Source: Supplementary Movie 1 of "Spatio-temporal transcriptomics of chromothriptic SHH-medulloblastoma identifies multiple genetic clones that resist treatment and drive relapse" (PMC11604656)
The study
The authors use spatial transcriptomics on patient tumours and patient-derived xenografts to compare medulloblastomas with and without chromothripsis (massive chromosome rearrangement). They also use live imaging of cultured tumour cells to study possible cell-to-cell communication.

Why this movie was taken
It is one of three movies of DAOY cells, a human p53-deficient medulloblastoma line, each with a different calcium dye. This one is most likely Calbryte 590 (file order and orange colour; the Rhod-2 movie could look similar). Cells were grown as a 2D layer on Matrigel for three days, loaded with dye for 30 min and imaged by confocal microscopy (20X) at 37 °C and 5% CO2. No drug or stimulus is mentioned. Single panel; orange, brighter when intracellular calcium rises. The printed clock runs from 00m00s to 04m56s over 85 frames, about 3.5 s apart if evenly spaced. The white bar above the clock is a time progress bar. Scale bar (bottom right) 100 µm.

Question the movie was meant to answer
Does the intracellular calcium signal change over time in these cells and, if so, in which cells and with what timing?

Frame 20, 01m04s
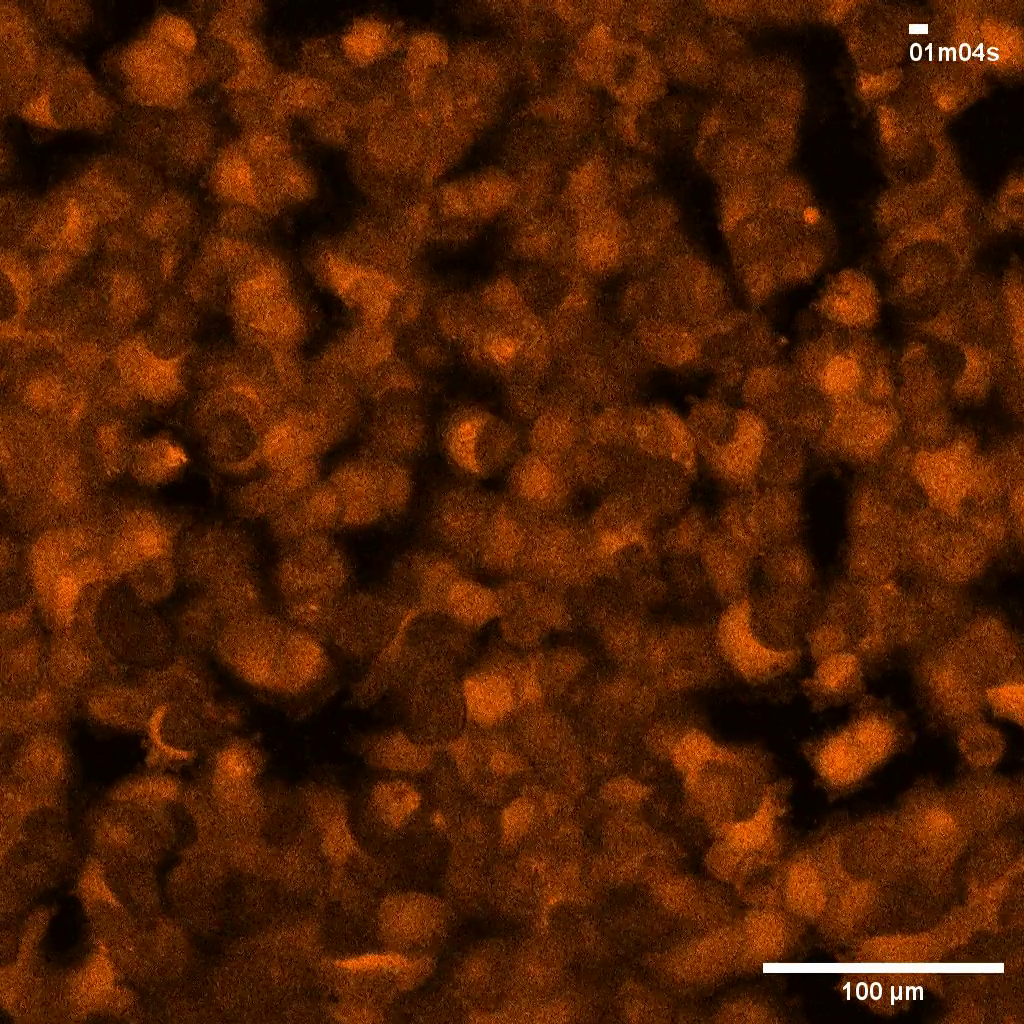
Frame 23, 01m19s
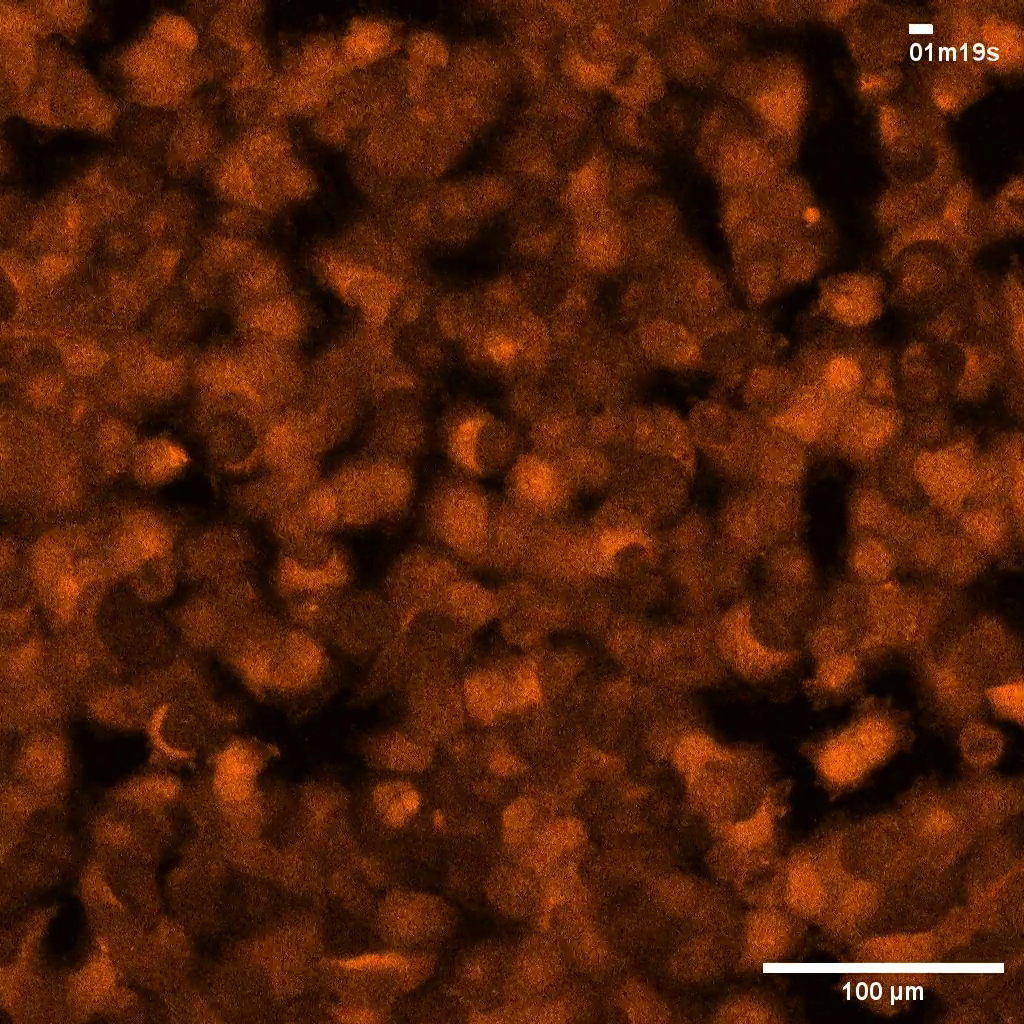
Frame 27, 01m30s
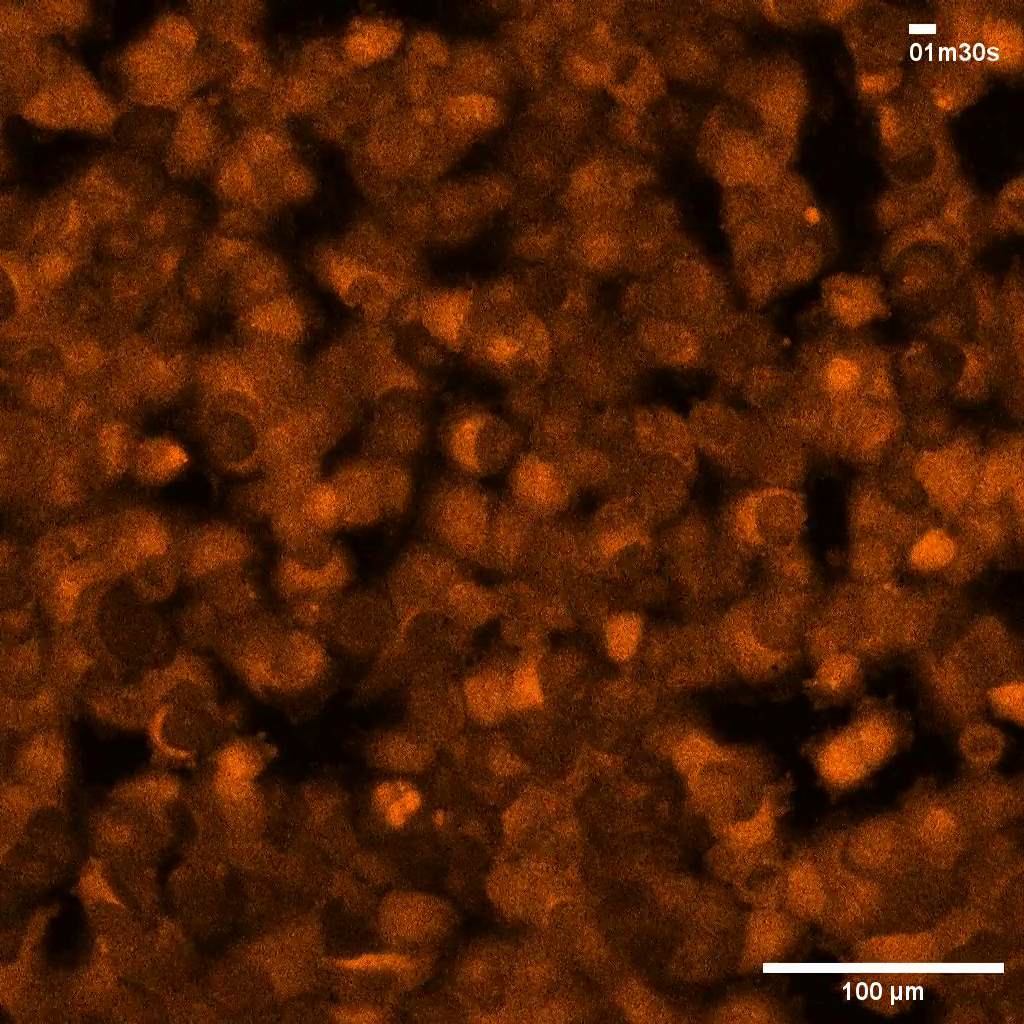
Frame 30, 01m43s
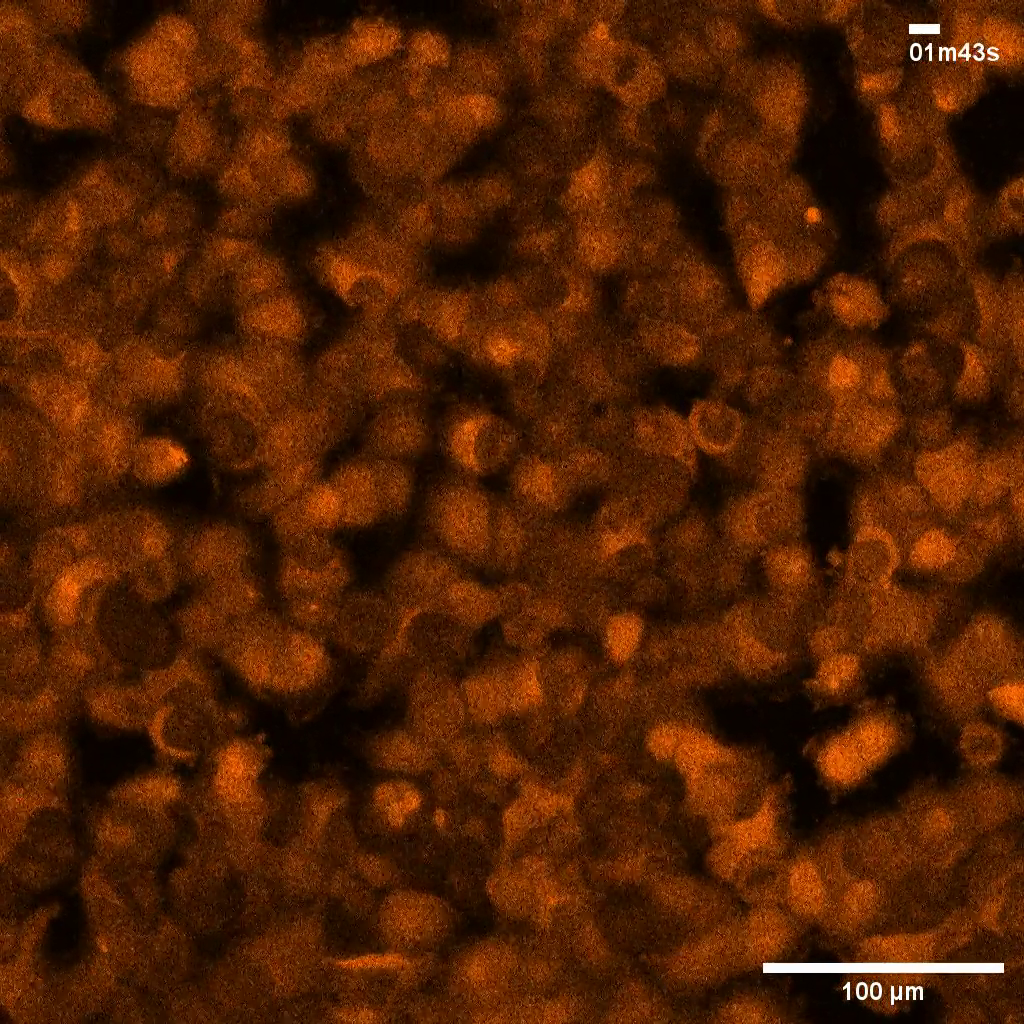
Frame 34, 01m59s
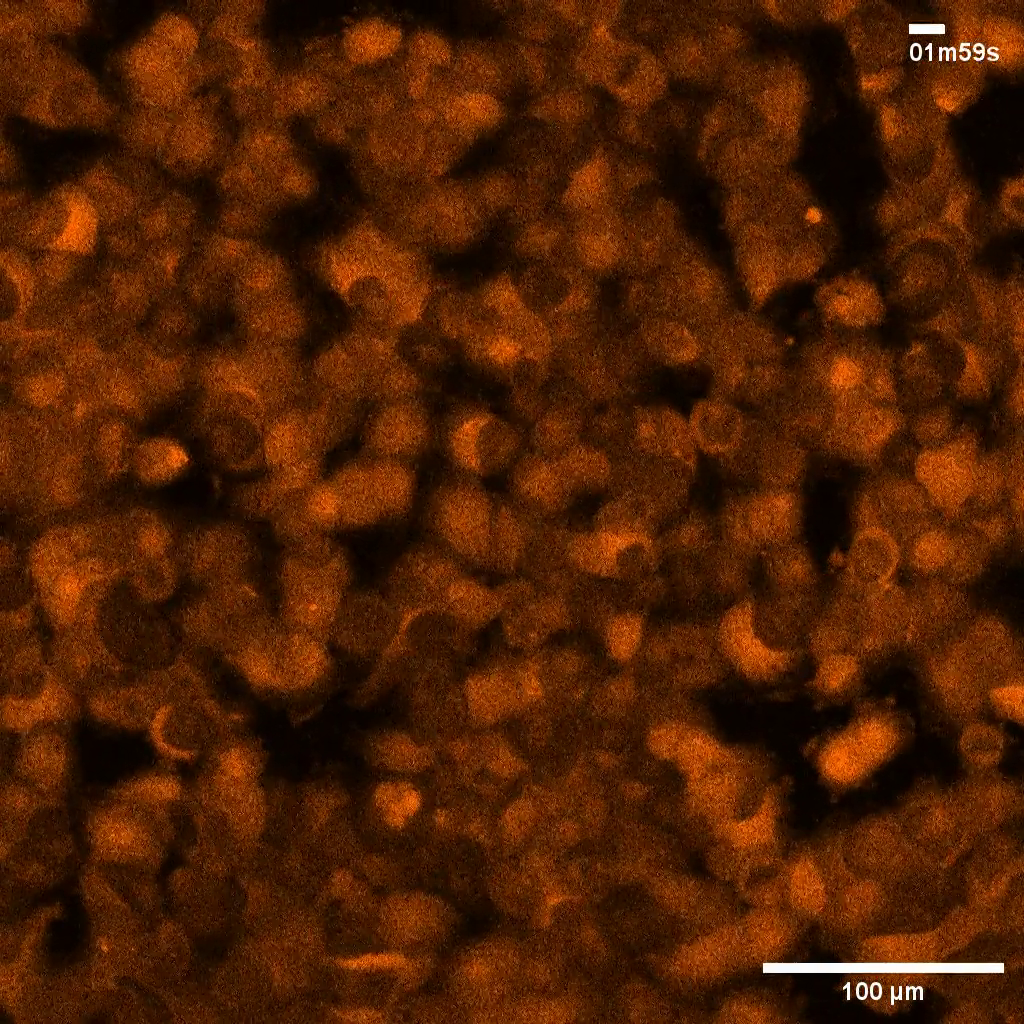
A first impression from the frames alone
Neighbouring pairs stay close in phase for three rounds although the leader changes. Seen in frames and notes: the corner pair fires at about 56/71, 156/141 and 241/260 s. The curved/broad pair fires at about 64/79, 141 and 154/156-160, and 256/251 s. The wedge/small pair fires at about 86/90, 181-185/175 and 256-260/270 s. Each round falls within about 20 s, while the cycle is about 75-105 s. The notes took the changing order as evidence against a fixed relay, and that holds. Established knowledge: weakly coupled oscillators, or cells sharing a local input, can stay close in phase without a constant leader. Inference: weak mutual coupling or a shared local drive is therefore not excluded by order reversal. Main caution: the pairs were picked after the fact because both members were active, and two independent cells with similar periods that start close in phase will stay close for only three rounds. The summary found no shared timing on average beyond 25 µm.

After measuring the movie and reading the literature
Neighbouring tumour cells' matched calcium timing fits chance
Three pairs of neighbouring brain tumour cells do flash with calcium at similar times for three rounds, but in this five-minute movie far-apart cells match as often (18% of touching pairs and 18% of distant pairs), so being neighbours adds nothing that we could detect.

First the limits. Coupling itself could not be tested: no gap-junction block, ATP removal or long recording is available. The neighbour test is also weak: of 125 near pairs, 12 planted coupled pairs were detected in half of runs, and 8 in none. Three coupled pairs would be missed.

What is seen is sound. All three named pairs flash at the stated times: corner cells 56/156/241 and 71/141/260 s, curved and broad 64/141/154/256 and 79/160/251 s, wedge and small 86/185/260 and 90/175/270 s. The first cell to fire changes in each. The centres are 32-42 µm apart, and the curved cell fires four times.

What fails is the idea that being neighbours matters. Cells with three flashes have mean periods near 86-100 s in all three movies, so unrelated cells often agree over five minutes. In the main movie 18 of 100 touching pairs match three rounds within 20 s, as permuted positions predict (17.4±3.7), and 541 of 3057 pairs over 100 µm apart do so. Twelve touching pairs also swap leader, against 11.5±3.1. The Fluo-4 and Rhod-2 movies show no significant touching-pair excess (6 of 20, 10 of 52). One corner cell and the curved cell, 313 µm apart, differ by only 7, 0 and 4 s, using the best three of four peaks.

Some measurements point the other way. Below 25 µm, rises are slightly correlated in all movies, mostly within one frame; coupling, light overlap and one cell counted twice are not separated. Matching at all distances exceeds circularly shifted traces (main far pairs 17.7% against 13.1±0.6%). That is not a neighbour effect, but a field-wide influence is untested and strict independence is not shown. In the main movie near non-touching pairs match less (16 of 142), which Rhod-2 does not repeat.

The source paper shows the rhythm: Fig. 7H plots regular single-cell spikes about every 100 s. Methods mention network analysis, but the text, Fig. 7, peer review file and reporting summary give no neighbour timing. Spontaneous DAOY signals are separately published (PMC11939613), and a gap-junction model describes phase waves with leading cells (PMC5226819).

The first reader is right that changing order does not exclude coupling, but these three pairs are no evidence for it. The authors' 30-minute recordings would be the next test.

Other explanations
1) Weak mutual coupling of these neighbours (about 9%). For: rise correlation at 15-25 µm is 0.073 (permuted 0.009±0.020) main, 0.175 (0.009±0.037) Fluo-4, 0.080 (0.006±0.031) Rhod-2; at 25-50 µm in the main movie 0.028 (0.009±0.011), about 1.7 SD. Onset coincidence within 8 s at 15-25 µm is 0.208 (0.169±0.021) main and 0.206 (0.151±0.031) Rhod-2. Pairs at 12-25 µm match in 4 of 10 (Fluo-4) and 6 of 21 (Rhod-2), and stay matched in 4 of 6 and 6 of 12, but 6 of 48 and 2 of 13 in the main movie. Order reversal alone does not exclude coupling. Against: touching pairs match as often as permuted ones; reversals are not enriched; the short-range excess is mostly in the 0-3.5 s bin, as optical overlap or two regions in one cell would also give. These were not separated.
2) Shared drive, local (e.g. ATP) or field-wide (about 6%). For: the excess over circular shifts at all distances. Against: no local enrichment; mean rise correlation at 100-250 µm is 0.010 or less.
3) Artefact: drift, flicker or bleed (about 3%). Against: discrete cell-shaped flashes at different frames in the two strong pairs.

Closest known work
Nearest opened: PMC11604656 (source). Same cells, same roughly 100 s rhythm in single-cell traces; no pairwise timing found. PMC11939613 (opened, passages): spontaneous calcium signals in DAOY, 67±23% of cells, about 40 s 'wavelength' from 1 min recordings; no neighbour timing in the passages read. PMC5226819 (opened, passages): gap-junction model where sensitive cells lead phase waves; cites low-Cx26 GT1-7 cells with asynchronous and high-Cx26 cells with wave-like oscillations; different cells, and it expects a region that takes the lead. Abstract or opening only: PMC10847113 (glioblastoma connectivity), PMC2917103 (random single-cell calcium spikes). Left as new: only the negative pair count in these three short movies.

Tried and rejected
Matched exact-three-event pairs by distance with two merge rules and two event thresholds. Results against my reading there: unmerged seeds gave a below-25 µm excess in all three movies (6 of 24, 6 of 10, 12 of 24) with little reversal (1, 0, 1), consistent with two regions in one cell but not proven; main 50-100 µm unmerged reached p=0.01 with reversal, not kept after merging (p=0.20) nor seen in the other movies; Fluo-4 8-25 µm merged gave 2 of 6 (p=0.065). The last lines of that output were cut off. Also run: rise correlation, where a planted coupled pair gives 0.72-0.79; lag-resolved onsets and conditional persistence; true-clock repeat (19 of 125, permuted 21.6±4.2, p=0.76; but above the circular shift 14.5±3.6) and planted-pair power; touching versus non-touching and near/far circular shifts. Touching was judged by watershed on the activity map, not by membrane stain.

